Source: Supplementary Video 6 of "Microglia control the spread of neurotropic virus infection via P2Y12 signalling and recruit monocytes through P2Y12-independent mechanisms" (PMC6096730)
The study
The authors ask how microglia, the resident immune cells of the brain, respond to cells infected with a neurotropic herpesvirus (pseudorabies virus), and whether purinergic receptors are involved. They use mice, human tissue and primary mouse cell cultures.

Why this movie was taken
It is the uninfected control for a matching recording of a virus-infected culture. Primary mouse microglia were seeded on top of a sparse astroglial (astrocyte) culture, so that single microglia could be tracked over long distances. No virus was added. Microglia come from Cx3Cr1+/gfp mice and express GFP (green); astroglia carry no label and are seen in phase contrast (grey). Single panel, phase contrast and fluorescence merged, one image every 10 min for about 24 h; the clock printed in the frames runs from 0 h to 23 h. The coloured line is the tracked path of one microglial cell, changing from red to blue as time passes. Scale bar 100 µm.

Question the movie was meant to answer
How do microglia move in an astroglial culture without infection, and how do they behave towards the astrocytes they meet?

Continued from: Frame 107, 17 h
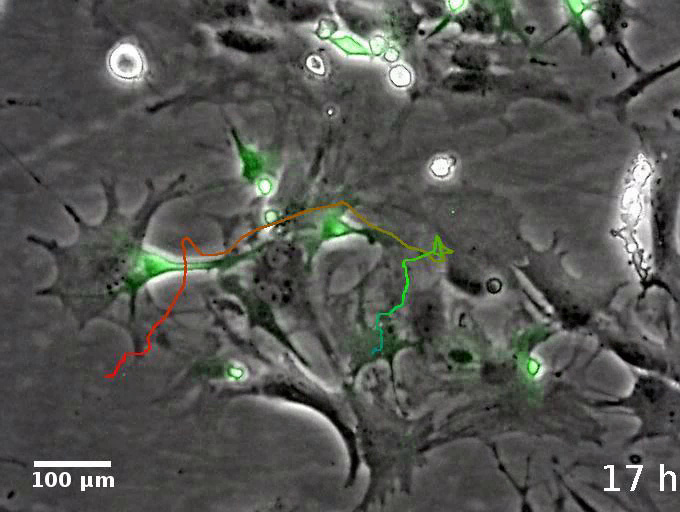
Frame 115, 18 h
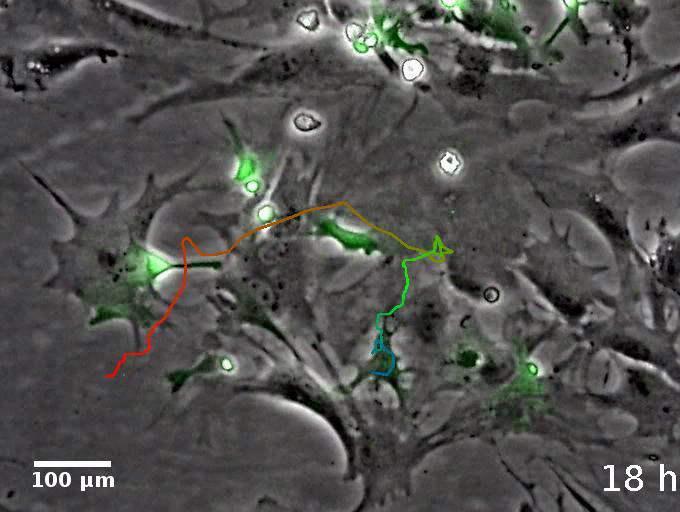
Both bright, rounded astroglia have spread again, and the way they did it favours division over recoil. The blebbed cell at right first formed a bright upper body above a paler lower one. Within the next 20 min they had flattened into two separate dark cells, the lower with bright granules like those in a daughter of the earlier division, and over the next 40 min or so it sent a broad sheet toward the neighbouring layer. The upper-left sphere elongated, pinched into two blebbing lobes, and one lobe flattened while the other stayed bright before spreading as a granular, elongated cell. I can follow only one of its products, so that division is probable rather than certain. No microglion led either event.

The far-left microglion withdrew the outer half of its long arm while spreading a faint GFP-positive sheet over its astrocyte, which ended as a lobe at that cell's lower edge. The tracked microglion looped locally, ending only about 30 µm from its start. At the top, the upper microglion drew together among the round bodies, partly rimming one, while a neighbouring microglion's arms branch alongside; overlap would look the same as engulfment.

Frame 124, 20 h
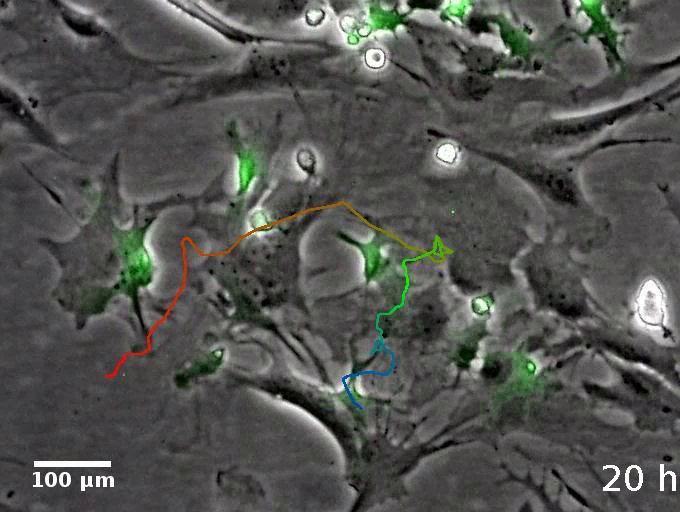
The uninfected culture now offers its best candidate yet for engulfment. A small, dark-ringed, GFP-negative body and a comma-shaped scrap of debris stayed near the lower-right microglia for most of this interval. Within the last 10 min they came together: the ringed body brightened, gained a GFP-positive rim and shifted about 15 µm, while the nearest microglion's GFP-positive body reached up to it. A process gathering both pieces would fit, as in early phagocytosis, though a microglial process lying over them could look the same.

At right, the long astrocyte stretched toward astroglia at the field edge until strands joined them. That link failed within about 10 min as a cell at the field edge rounded up brightly, probably for mitosis. The long astrocyte drew its body back into a tense triangle. No microglion touched the break.

The upper microglion has shrunk to a small, compact body beside the round bodies, which remain whole. The tracked microglion regained some mobility, crawling about 45 µm sideways, then turning sharply toward the astroglial hub below. The far-left cell withdrew the rest of its arm, spread, and grew a new process downward.

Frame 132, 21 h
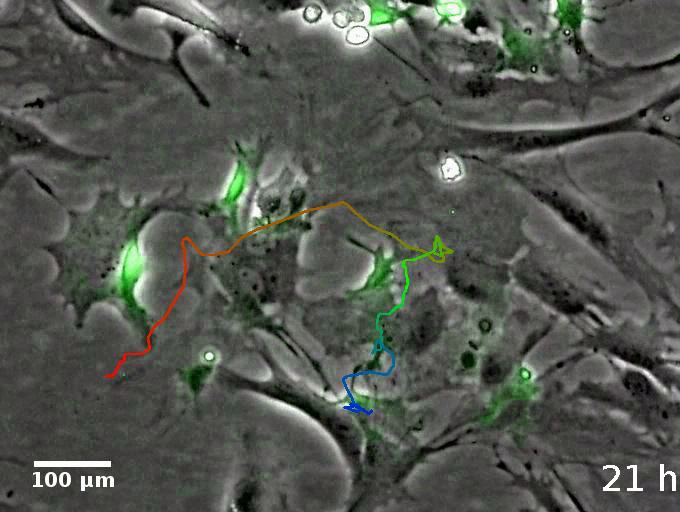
The astroglia show two more rounding episodes that look like divisions. At right, the rounded cell in the gap blebbed violently, resolved into two bodies, and these flattened one after the other. At upper left, a stretched astrocyte became a bright sphere within about 20 min, formed two bright lobes about 20 min later, and left two spread cells, one granular. No microglion touched either. Meanwhile the triangular astrocyte at right spent over an hour spreading a thin sheet down across the gap until it met the lower strand.

The engulfment candidate has strengthened a little. The dark-ringed body and the debris beside it moved nearly 30 µm toward the microglion's dark cell body, within its faint GFP-positive area. Transport of gathered material would fit, yet the ring stays distinct.

Near the upper-left microglion, the granular cell domed up again into a dark, vesicular mass, and the compact remnant from above slid about 50 µm to its side. The weakly GFP-positive cell beneath lost its round shape, but no GFP cup surrounds the mass. The tracked microglion reached the astroglial hub edge and shuttled within about 40 µm. The far-left cell narrowed into a bright spindle while its astrocyte stayed spread.

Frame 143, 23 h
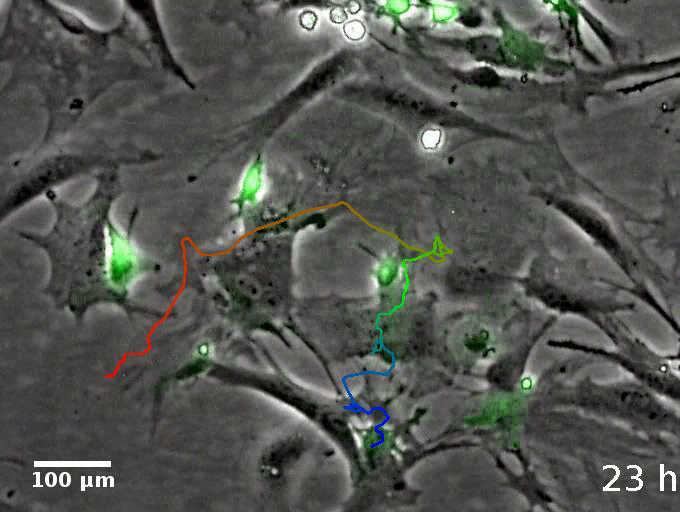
The uninfected culture ends as it ran, with astroglia rearranging on their own and microglia exploring locally. One of the recently spread astroglia at the top stretched down within about 20 min until its process reached the upper-left microglion. It then swung toward the long astrocyte at right, which shifted leftward, and together they now form a smooth arch that suggests shared tension. No microglion led this.

At lower right, the debris fused with the microglion's dark centre, and the small ring followed to its edge, where it can still just be traced, while a faint, rounded GFP-positive skirt spread around them. Uptake is now the simplest reading, but collapse of that cell around adhering debris would look similar. The bead on the lower-left microglion keeps a GFP-positive rim, so it could be its raised soma, a bleb or cargo. The vesicular bodies near the upper-left microglion flattened into a granular strip. The round bodies at the top are still whole, and the microglion among them is no longer visible there.

The tracked microglion wound roughly 45 µm into the astroglial hub. Its early long runs and later lingering, without visible attack on astrocytes, suggest patrol rather than sustained recruitment.

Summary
Microglia here move by extending protrusions, adhering, then pulling in the soma and rear, while contractile, dividing astroglia provide a changing substrate. At 0 h most microglia were compact. Within about 2 h many had flattened or branched, and the tracked cell had crawled roughly 200 µm along an astroglial border. It then turned across the layer, paused beside the central microglion at about 4 h, passed it, and reached its right-hand exploration site by about 6 h. From then on it mostly explored locally, drifting through the central layer by 16 h and into the lower astroglial hub by 23 h. Other microglia stayed put, alternating between sheets and thin processes. Astroglia shifted and let go early (2–6 h), one clearly divided (about 7 h), and several later rounded, became two-part and respread (12–21 h), probably also dividing. One microglion sat among round, phase-bright bodies at the top from about 12 h, yet these stayed whole. At lower right, debris was drawn to a microglion's centre (20–23 h), the best but unproven case of uptake.

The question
The movie answers this partly. Without infection, the tracked microglion made early runs separated by turns and pauses, then slow, tangled exploration; the paths at 2, 8, 16 and 23 h show this. Microglia crawled over astroglia, followed their edges, lingered and left. I saw no sustained gathering around an intact astrocyte and no clear attack; the dividing astrocyte near 7 h was left alone. One astrocyte lying along a microglion shrank to a small body at 16–17 h, cause unknown. The far-left microglion stayed with its astrocyte throughout, and that astrocyte remained spread at 23 h. One track cannot establish typical speed or directionality, purinergic signalling was not tested, and differences from infection need the matching recording.

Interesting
First, microglia differed in mobility: the tracked cell roamed, while the far-left one remained on one astrocyte, and the tracked cell slowed after about 6 h. Stable subtypes, stronger adhesion or a denser substrate could explain this. The difference is clear, the cause unknown. Track many cells across astroglial densities, with adhesion blocked.

Second, stretched astroglia repeatedly became bright spheres within 10–20 min, blebbed, formed two parts and respread (12–21 h), mostly without microglial contact. This matches the clear division near 7 h, so mitosis is likelier than recoil from damage, though daughters could not always be followed. Label DNA and add a viability dye, and ask whether microglia respond to mitotic rounding or to any ATP released.

Third, small round bodies accompanied several flat microglia. At right, from the start to about 9 h, the body was the cell's own soma, which lagged behind the protrusions and then caught up. Those at lower left could be somata, blebs or cargo. Label nuclei, membranes and lysosomes and image in three dimensions; a pH-sensitive debris label would test uptake.

